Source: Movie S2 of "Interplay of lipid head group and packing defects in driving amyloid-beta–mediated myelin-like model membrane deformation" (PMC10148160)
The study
The authors incubate Aβ-40 peptide with synthetic lipid membranes that differ in lipid shape and charge, and test over 24 h how peptide and membrane affect each other. There are no cells.

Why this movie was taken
It is one of six FRAP (fluorescence recovery after photobleaching) movies covering three membrane compositions at 12 and 24 h of incubation. This one is a giant unilamellar vesicle of DOPC/BSM/cholesterol/PIP2 (2:4:3:1) at 12 h with 2.5 µM Aβ-40. Green is Aβ-40 doped with 10% HiLyte 488-labelled Aβ-40; the membrane also carries rhodamine-PE, but no red channel appears in the frames seen. Single confocal view at the vesicle's equatorial plane. The white circle marks the region of interest for bleaching (nominal radius 2.2 to 2.4 µm). The protocol is pre-bleach images at low laser power, a 30 s full-power bleach, then recording at low power for several seconds. Frame interval not stated; no clock or scale bar visible.

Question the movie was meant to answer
Is the labelled peptide at the membrane mobile or immobile, judged by what happens to green fluorescence in the circled region after bleaching?

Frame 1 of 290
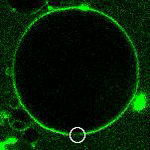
This is a giant vesicle, a closed lipid bilayer of DOPC, sphingomyelin, cholesterol and negatively charged PIP2, after 12 h in Aβ-40. The HiLyte-labelled peptide has collected on the membrane as a thin, nearly continuous rim. The surrounding solution holds a dimmer haze of peptide while the lumen stays almost black, so the bilayer is still closed enough to keep most peptide out. Aβ-40 is itself net negative near neutral pH, so binding probably depends on its basic residues and hydrophobic segment rather than on simple charge attraction. Dense peptide-rich deposits sit against the outer face at the top and lower flank; they could be aggregates or peptide-coated lipid clumps, and smaller neighbouring vesicles carry faint rims too.

The experiment asks whether bound peptide moves. Monomers or small oligomers diffusing with fluid lipid, or exchanging with solution, should refill a bleached patch; peptide locked into a large assembly should leave it dark. The rim already nearly disappears inside the circle while staying bright on both sides, so this frame was most likely taken after the bleach, though without a pre-bleach image a naturally peptide-poor stretch cannot be excluded. Later frames will show whether that gap fills.

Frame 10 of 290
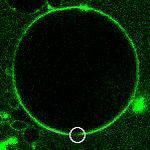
The peptide coat hasn't refilled the gap, though it is no longer quite as dark: the rim inside the circle rises from roughly 0.3 to 0.4 of the coat on either side, and most of that faint trace lies at one edge. This is only the second recorded image, so a gap that is still dark says little about whether bound peptide can move. An edge that fills ahead of the middle is what peptide sliding along fluid lipid would do, but one dim image could also reflect noise or an uneven bleach. Soluble peptide still bathes the patch, so supply is probably not limiting, and exchange with solution remains possible too.

The vesicle keeps its outline and its dark lumen, so the bilayer still holds back peptide. The dense deposit on the lower flank shifts slightly along the membrane, probably by drifting or tilting through the focal plane rather than dissolving. It moves while the neighbouring rim holds still, so it is at most loosely tethered.

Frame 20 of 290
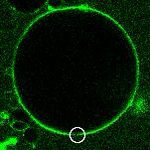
The peptide on the bleached stretch may be showing a first slight return of fluorescence: a faint, broken trace now spans more of the gap, where before it clung to one edge. It is still far dimmer than the flanking coat, at about 0.4 of its brightness, and close to the noise, so it needs to persist before it counts as recovery. The edge that brightened first remains ahead of the middle. If real, this could be mobile peptide sliding in along the bilayer or arriving from solution.

The dense deposit on the lower flank dims sharply in one step while the adjacent rim stays crisp. Bleaching or dissolving would hardly be so abrupt and local, so it has probably moved out of the focal plane, supporting loose attachment. The lumen stays dark, so the bilayer still excludes peptide.

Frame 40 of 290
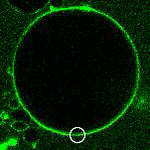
The labelled peptide is returning to the bleached stretch: the broken trace seen earlier has persisted and joined into a thin, nearly continuous line across the gap, at about 0.7 of the flanking coat. At least some bound Aβ-40 is therefore mobile, and much of the recovery so far has come in these two images. The edge that filled first is still slightly ahead, but the middle has largely caught up, so lateral diffusion along fluid lipid and exchange with soluble peptide both remain possible. The rest of the rim has brightened by only about a tenth since the first frame, far less than the patch, so a general rise in signal or a focus shift cannot explain the return. How much recovers is still open.

The dense deposit by the lower flank fades further in steps while the rim beside it stays sharp, again fitting drift out of focus. The small peptide-bearing ring against the opposite flank, faint a moment ago, sharpens again, probably a neighbouring vesicle or lipid fragment returning to focus. The lumen remains dark, so the bilayer still excludes peptide.

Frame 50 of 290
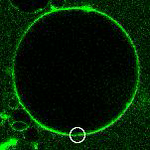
The peptide on the bleached stretch keeps its partial return but gains nothing in this image: the line across the gap is still nearly continuous and clearly dimmer than the coat on either side, at about two thirds of its brightness. Its persistence in another image makes noise a less likely source and supports a mobile fraction of Aβ-40. One image without a gain is within the scatter, so it does not mark a plateau, and sliding along the bilayer and exchange with solution remain equally possible.

A small peptide-rich spot appears on the lower flank, on or just inside the rim, as the deposit outside fades to haze. It shows up in one step, so a cluster probably moved into the focal plane rather than assembled there; whether it came from the deposit can't be told. The body against the opposite flank also blurs, suggesting that it too is only loosely held. The lumen stays dark, so the bilayer still excludes peptide.

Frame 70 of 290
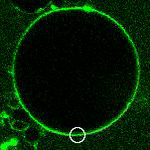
The bleached stretch holds its partial recovery and may be gaining slightly: the peptide line now crosses the circle without obvious breaks, though it is still thinner and dimmer than the flanking coat. Two further recorded images agree, which supports a mobile fraction of Aβ-40, but the small gain gives neither a rate nor a plateau. The refill still shows no front moving in from the edges, so lateral diffusion and exchange with soluble peptide remain unresolved.

The peptide-rich material around the vesicle is less settled. The small neighbouring vesicle turns from a closed oval into an open, cup-like section, probably by moving or flexing through the focal plane rather than rupturing. The hazy body on the opposite flank resolves into a short strand touching the rim, so its earlier blurring probably reflected focus and was poor evidence of loose attachment; it may be a tethered lipid or peptide fragment. The spot on the lower flank fades into the coat. The lumen stays dark, so the bilayer still excludes peptide.

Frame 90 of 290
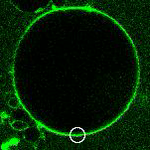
The peptide on the bleached stretch makes a clear advance: the continuous line across the circle rises from roughly three quarters of the flanking coat to about nine tenths. Most of the bound Aβ-40 there must therefore be replaceable. Meanwhile the whole coat has gained about a fifth since the first frame, around the vesicle and without broadening, while the surrounding solution stays nearly constant. Focus alone would hardly do this, so labelled peptide is probably still being added from solution or is replacing peptide dimmed elsewhere on the vesicle by the long bleach. With no clear front visible, lateral diffusion and exchange with solution remain unresolved in the patch itself.

The small neighbouring vesicle shows a closed, lens-shaped outline again, which supports my reading that its membrane never ruptured. Another small vesicle beside the rim, seen before as an arc, sharpens into a ring. On the lower flank, peptide-rich material thickens the rim in two steps, with a strand running outward, probably a contact or tether entering the focal plane. Its nearness to the neighbouring vesicles there suggests that membranes meet at this point. The lumen stays dark.

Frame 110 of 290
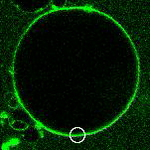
The bleached stretch keeps its returned peptide but gains no more: the line across the circle stays continuous over two more recorded images, at about nine tenths of the coat beside it. Recovery is therefore slowing as it nears the level of the surrounding membrane. Any immobile share of Aβ-40 would have to be small, about a tenth at most if the patch was as bright as its flanks before bleaching. The route of refilling remains open.

The peptide-rich thickening on the lower flank stays in place and sharpens into a wedge with a strand running outward, which supports a lasting attachment. That strand borders a dark space that excludes peptide, so it may be the coated wall of an adjoining vesicle rather than the free tether I suggested. Peptide and lipid could be collecting where the two membranes meet. The small ring beside the rim fades to an arc, probably by leaving focus. The main lumen stays dark, so the bilayer still excludes peptide.

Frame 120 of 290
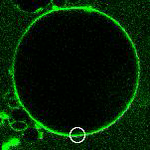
The bleached stretch is now almost level with its surroundings: in the one new recorded image, the peptide line across the circle is continuous and reaches about 0.95 of the flanking coat. That difference is within the scatter between images, so nearly all the bound Aβ-40 here appears able to be replaced, and a separate immobile share is not needed to explain the line.

The peptide-rich wedge on the lower flank flattens along the rim, and a dim gap now separates it from the strand, which shrinks to a short, bright piece. Both keep their places, so the contact is probably flexing or tilting through the focal plane rather than detaching. The piece still borders the dark, peptide-excluding space, so it may be a peptide-rich patch on the neighbouring vesicle's wall; the break makes an evenly coated wall less likely. The small oval vesicle stays closed, and the main lumen stays dark, so neither bilayer shows signs of rupture.

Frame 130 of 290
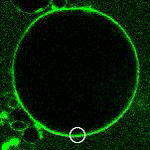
The bleached stretch shows no clear further gain because little remains to be regained: in the one new recorded image, the peptide line across the circle is continuous and about 0.96 as bright as the flanking coat, a difference too small to resolve. This fits a bound pool of Aβ-40 that is almost wholly mobile, whichever way the new peptide arrives.

On the lower flank, the dark, peptide-excluding space now has a faint, rounded outline, which supports an adjoining vesicle with its own thinly coated membrane. The bright strand lies along its side and nearly rejoins the wedge on the main rim, so last note's gap probably reflected flexing or focus rather than a broken contact. Peptide is therefore unevenly spread on this neighbour, densest near where the two membranes meet, perhaps because the contact traps peptide-rich material. The fragment touching the opposite flank is no longer distinct, probably out of focus. The main lumen stays dark.

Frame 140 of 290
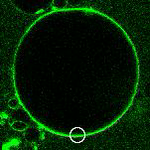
The bleached stretch keeps its returned peptide. The line across the circle is continuous and, within the scatter between images, as bright as the adjacent coat, so the refill looks essentially complete and there is no sign of a large immobile pool.

The main vesicle moves slightly away from its upper neighbour as a whole, by roughly a quarter of a micrometre, while its lumen stays dark. Its outline keeps the same shape, so this is a small drift or tilt rather than a local yielding of the membrane. The small vesicle beside the rim is again a closed ring, which supports its earlier fading as loss of focus rather than rupture.

On the lower flank, the peptide-rich wedge flattens, the strand separates and dims, and the adjoining vesicle's outline blurs. This contact has now changed this way twice without the pieces leaving their places, so it is probably a lasting attachment that moves through the focal plane. A second peptide-rich fragment appears beyond it, probably carried into focus.

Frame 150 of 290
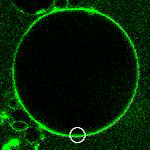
The bleached stretch gains no further peptide: in the one new recorded image its line is still continuous and about nine tenths as bright as the flanking coat, within the spread of recent images. Most of the bound Aβ-40 has therefore been replaced, and a small immobile share can be neither shown nor excluded from one image.

The large neighbouring vesicle above now shows its thin peptide coat as a clear arc around a dark lumen. A dense deposit lies along that arc, where it approaches the main rim. It was only a thin streak on the neighbour's wall in the first frames and has thickened several-fold since, so it belongs to the neighbour, at least at first, and either grew there or moved into the focal plane. Peptide-rich material at two such close approaches, here and on the lower flank, makes trapping at contacts more plausible, though lipid clumps could look alike.

The lower-flank strand dims in place and the small ring fades again, both probably moving through focus. The main lumen stays dark.

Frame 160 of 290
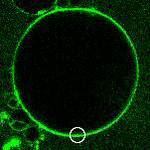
The bleached stretch is now indistinguishable from its surroundings: in the one new recorded image the peptide line inside the circle is as bright as the coat beside it. This speaks against a sizeable immobile share of Aβ-40, although a step this small is no larger than the variation between images. The whole coat is about a quarter brighter than at the start, so the patch has kept pace with a membrane that is itself still gaining label, slowly. No front is visible, so the route of refilling remains open.

The main vesicle shifts back slightly toward its upper neighbour with no clear change of shape, as a small drift would do. The dense deposit on the neighbour's wall now lies closer to the main rim, so peptide-rich material is coming to bridge the narrowing gap between two membranes. Beside it, the bright corner where another wall meets the main rim, present from the start, is shrinking. On the lower flank, the strand lengthens along the adjoining vesicle and the small ring closes again, both probably returning to focus. The lumens stay dark, showing no sign of leakage.

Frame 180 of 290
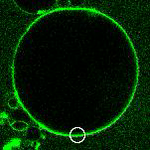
The bleached stretch keeps its returned peptide: across two new recorded images the line through the circle stays continuous, level with the coat in the first and about a tenth below it in the second. Differences of this size come and go between images, so they reflect scatter rather than peptide lost or held back. The simplest reading remains that nearly all the bound Aβ-40 in the patch has been replaced.

The small oval vesicle loses the tapered end that pointed toward the main rim and becomes a smooth, closed lens, so its bilayer is intact and probably flexes or tilts through focus. The lower-flank wedge flattens again but keeps its place, as a lasting attachment would. Near the upper neighbour, the bright corner present since the start fades into the rim, while the dense deposit beside it now lies directly against the main membrane. Material first carried on the neighbour's wall thus touches both vesicles, which supports a peptide-rich contact, though it could also have rotated into view. The main lumen stays dark, with no sign of leakage.

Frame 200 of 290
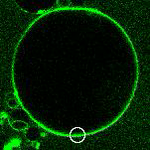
The bleached stretch is as bright as its surroundings: over two new recorded images, peptide forms a continuous line across the circle that matches or slightly exceeds the coat beside it. The small excess is within the scatter and need not mean extra peptide, but no deficit remains that would call for an immobile Aβ-40 fraction. The route of refilling remains unresolved.

On the lower flank, the peptide-rich wedge thins into the rim, and the outer strand then contracts to a compact spot beside the dark, peptide-excluding space. No bridge to the main membrane is visible now, so the lasting attachment I proposed is less certain; the spot may instead be held by the adjoining vesicle, or the link may lie outside this plane.

The oval vesicle briefly tapers toward the main rim, then rounds up, as a closed, flexible bilayer could, though tilt would look similar. A peptide-bearing strand now curves from the dense clump along its far side, probably a neighbouring membrane entering focus. The main lumen stays dark.

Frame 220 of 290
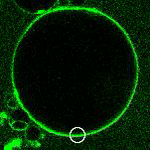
The bleached stretch keeps its returned peptide: over two new recorded images it crosses the circle as a continuous line, about a tenth below the flanking coat and then closer to it. After the small excess just before, this dip is scatter about the level of the surrounding coat rather than a persistent deficit. It fits bound Aβ-40 that is almost all exchangeable, by diffusion, by rebinding or by both.

The strand from the dense clump now ends at the near tip of the oval vesicle, which is drawn to a point there. It is therefore more likely a peptide-rich contact or tether between clump and vesicle than the separate membrane I suggested. The oval's other end tapers briefly toward the main rim, then closes, as a flexible or tilting bilayer would.

The compact spot on the lower flank fades beside the adjoining vesicle, probably leaving focus. The main rim stays thickened where the small ring approaches it, consistent with peptide or lipid gathering at contacts, although two overlapping coats would look similar. The main lumen stays dark.

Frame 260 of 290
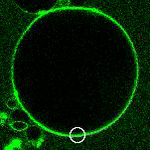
The bleached stretch stays level with its surroundings: over four new recorded images, returned Aβ-40 forms a continuous line across the circle, between about nine tenths of the flanking coat and equal to it. So long a stretch near the level of the coat makes complete or almost complete refilling convincing, and leaves room for only a small immobile share. The rim as a whole is now about 30 per cent brighter than at the start, with the solution unchanged, so peptide is probably still arriving on the membrane, though ever more slowly. The route into the patch remains unresolved.

At the upper neighbour, the dense deposit, already touching the main rim, merges further with it where the two membranes meet, and stays joined through successive images. This supports peptide or lipid gathering at contacts, although overlapping coats could contribute.

The strand from the clump to the oval vesicle fades while the oval stays closed, so any tether has probably left focus or let go. Beside the lower adjoining vesicle, the faded spot returns and then stretches into a strand, supporting attachment there. The main lumen stays dark.

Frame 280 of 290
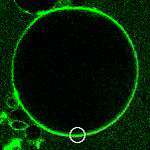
The bleached stretch remains refilled: over two new recorded images, Aβ-40 crosses the circle as a continuous line at least as bright as the nearby coat. No deficit persists that would mark an immobile share of peptide, and the route of refilling is still open.

The oval vesicle stays smooth and closed at first, then is drawn to a point at both ends, one toward the peptide-rich clump and the other toward the main rim. A peptide-bearing strand again reaches its clump-side tip, so the tether probably left focus earlier rather than letting go. Attachments pulling on a flexible bilayer would produce this shape, though tilt could contribute.

The thickening beside the small ring broadens, then slims in place, while the deposit at the upper neighbour remains joined to the main rim. Both fit lasting, peptide-rich contacts. The main lumen stays dark, with no sign of leakage.

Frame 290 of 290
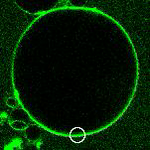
The bleached stretch ends the movie refilled: in the one new recorded image, Aβ-40 still forms a continuous line across the circle, as bright as the coat beside it. The sequence therefore points to membrane peptide that is nearly all mobile, in the sense that bleached molecules have been replaced by labelled ones. Without a pre-bleach reference, a small immobile share could still hide, since the patch's own starting brightness is unknown, and lateral diffusion remains unseparated from exchange with solution. The whole rim ends about a third brighter than it began, which suggests that at least some peptide reached the membrane from outside.

The oval vesicle loses its sharp points and rounds up as the strand at its clump-side tip fades. The pull I proposed last time is therefore either intermittent or partly an effect of tilt. Between the oval and the small ring, the peptide-excluding space shows a faint coated outline, probably another small vesicle lying beside the main rim. The upper junction slims but stays joined, and the main lumen remains dark, with no sign of leakage.

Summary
Aβ-40 binds the PIP2-containing bilayer from solution and forms a continuous fluorescent coat, while the lumen stays dark throughout. After 12 h of incubation the membrane therefore remains closed to most labelled peptide. No clock is shown, so times are frame numbers only; each recorded image is held for about ten frames, giving 30 images.

At frame 1 the coat inside the circle is about 0.3 as bright as the coat beside it, most likely because its label has just been bleached. It reaches about 0.7 by frame 40 and 0.9 by frame 90, with a time constant of about five to six recorded images. From frame 120 to 290 it averages 0.99 of the flanking coat, varying by about 0.07 between images. Labelled peptide has therefore entered the patch, either by sliding along the bilayer or by exchanging with solution.

The rest of the coat also gains about a third in brightness, without broadening, while the solution stays nearly constant. Elsewhere the system is loose and flexible. A dense deposit on the lower flank disappears between frames 1 and 70, probably by leaving focus. Small neighbouring vesicles change shape without visible rupture. A peptide-rich streak on the upper neighbour's wall thickens, then comes to lie against the main rim by about frame 180.

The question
The labelled peptide at the membrane is mobile, and nearly all of it is replaceable. The circled coat rises from about 0.3 to the level of its flanks, so no immobile fraction is needed to explain the end state. A share of up to about a tenth could hide in the scatter, and no pre-bleach image shows how bright this stretch was before. The general rise in the rim is far smaller than the patch's recovery and is removed by comparison with the flanks. The route is not settled. One edge filled ahead of the middle in frames 10 to 40, which leans toward lateral entry, but the bleach also reached past the opposite edge, so it may simply have been off-centre. In the matching 24 h movie (S5) the circled coat reaches only about three quarters of its flanks by the end, and more gradually image by image. If image intervals are similar, bound peptide becomes less mobile between 12 and 24 h.

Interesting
The whole rim brightens by about a third, and smaller rises of about 10 to 30 per cent occur in three of the other FRAP movies. Peptide may still be binding, or unbleached peptide may be replacing label dimmed across the vesicle by the long bleach. The rise is clear, its cause is not. Imaging an unbleached vesicle at the same low power, and washing out free peptide before bleaching, would separate these and also the two routes of refilling.

Peptide-rich material recurs at close approaches between vesicles, at the upper neighbour and on the lower flank. Aβ-40 could bridge membranes or become trapped between them. My confidence is moderate to low, because overlapping coats, lipid clumps or movement through focus look similar. Rhodamine-channel z-stacks, contact frequency with and without peptide, and FRAP at contacts would help.

Neighbouring vesicles carry much thinner coats than the main vesicle, as at the upper neighbour in frames 130 and 290. They may differ in PIP2 content, lamellarity or membrane orientation in the focal plane. Rhodamine-PE and a PIP2 probe, compared vesicle by vesicle, would test this.

The main lumen and those of large neighbours stay dark, so peptide binding need not open large, lasting leaks. I am fairly confident about bulk peptide entry, but small ions could still pass unseen. Size-graded dyes and an ion-sensitive indicator, followed to 24 h, would test that.

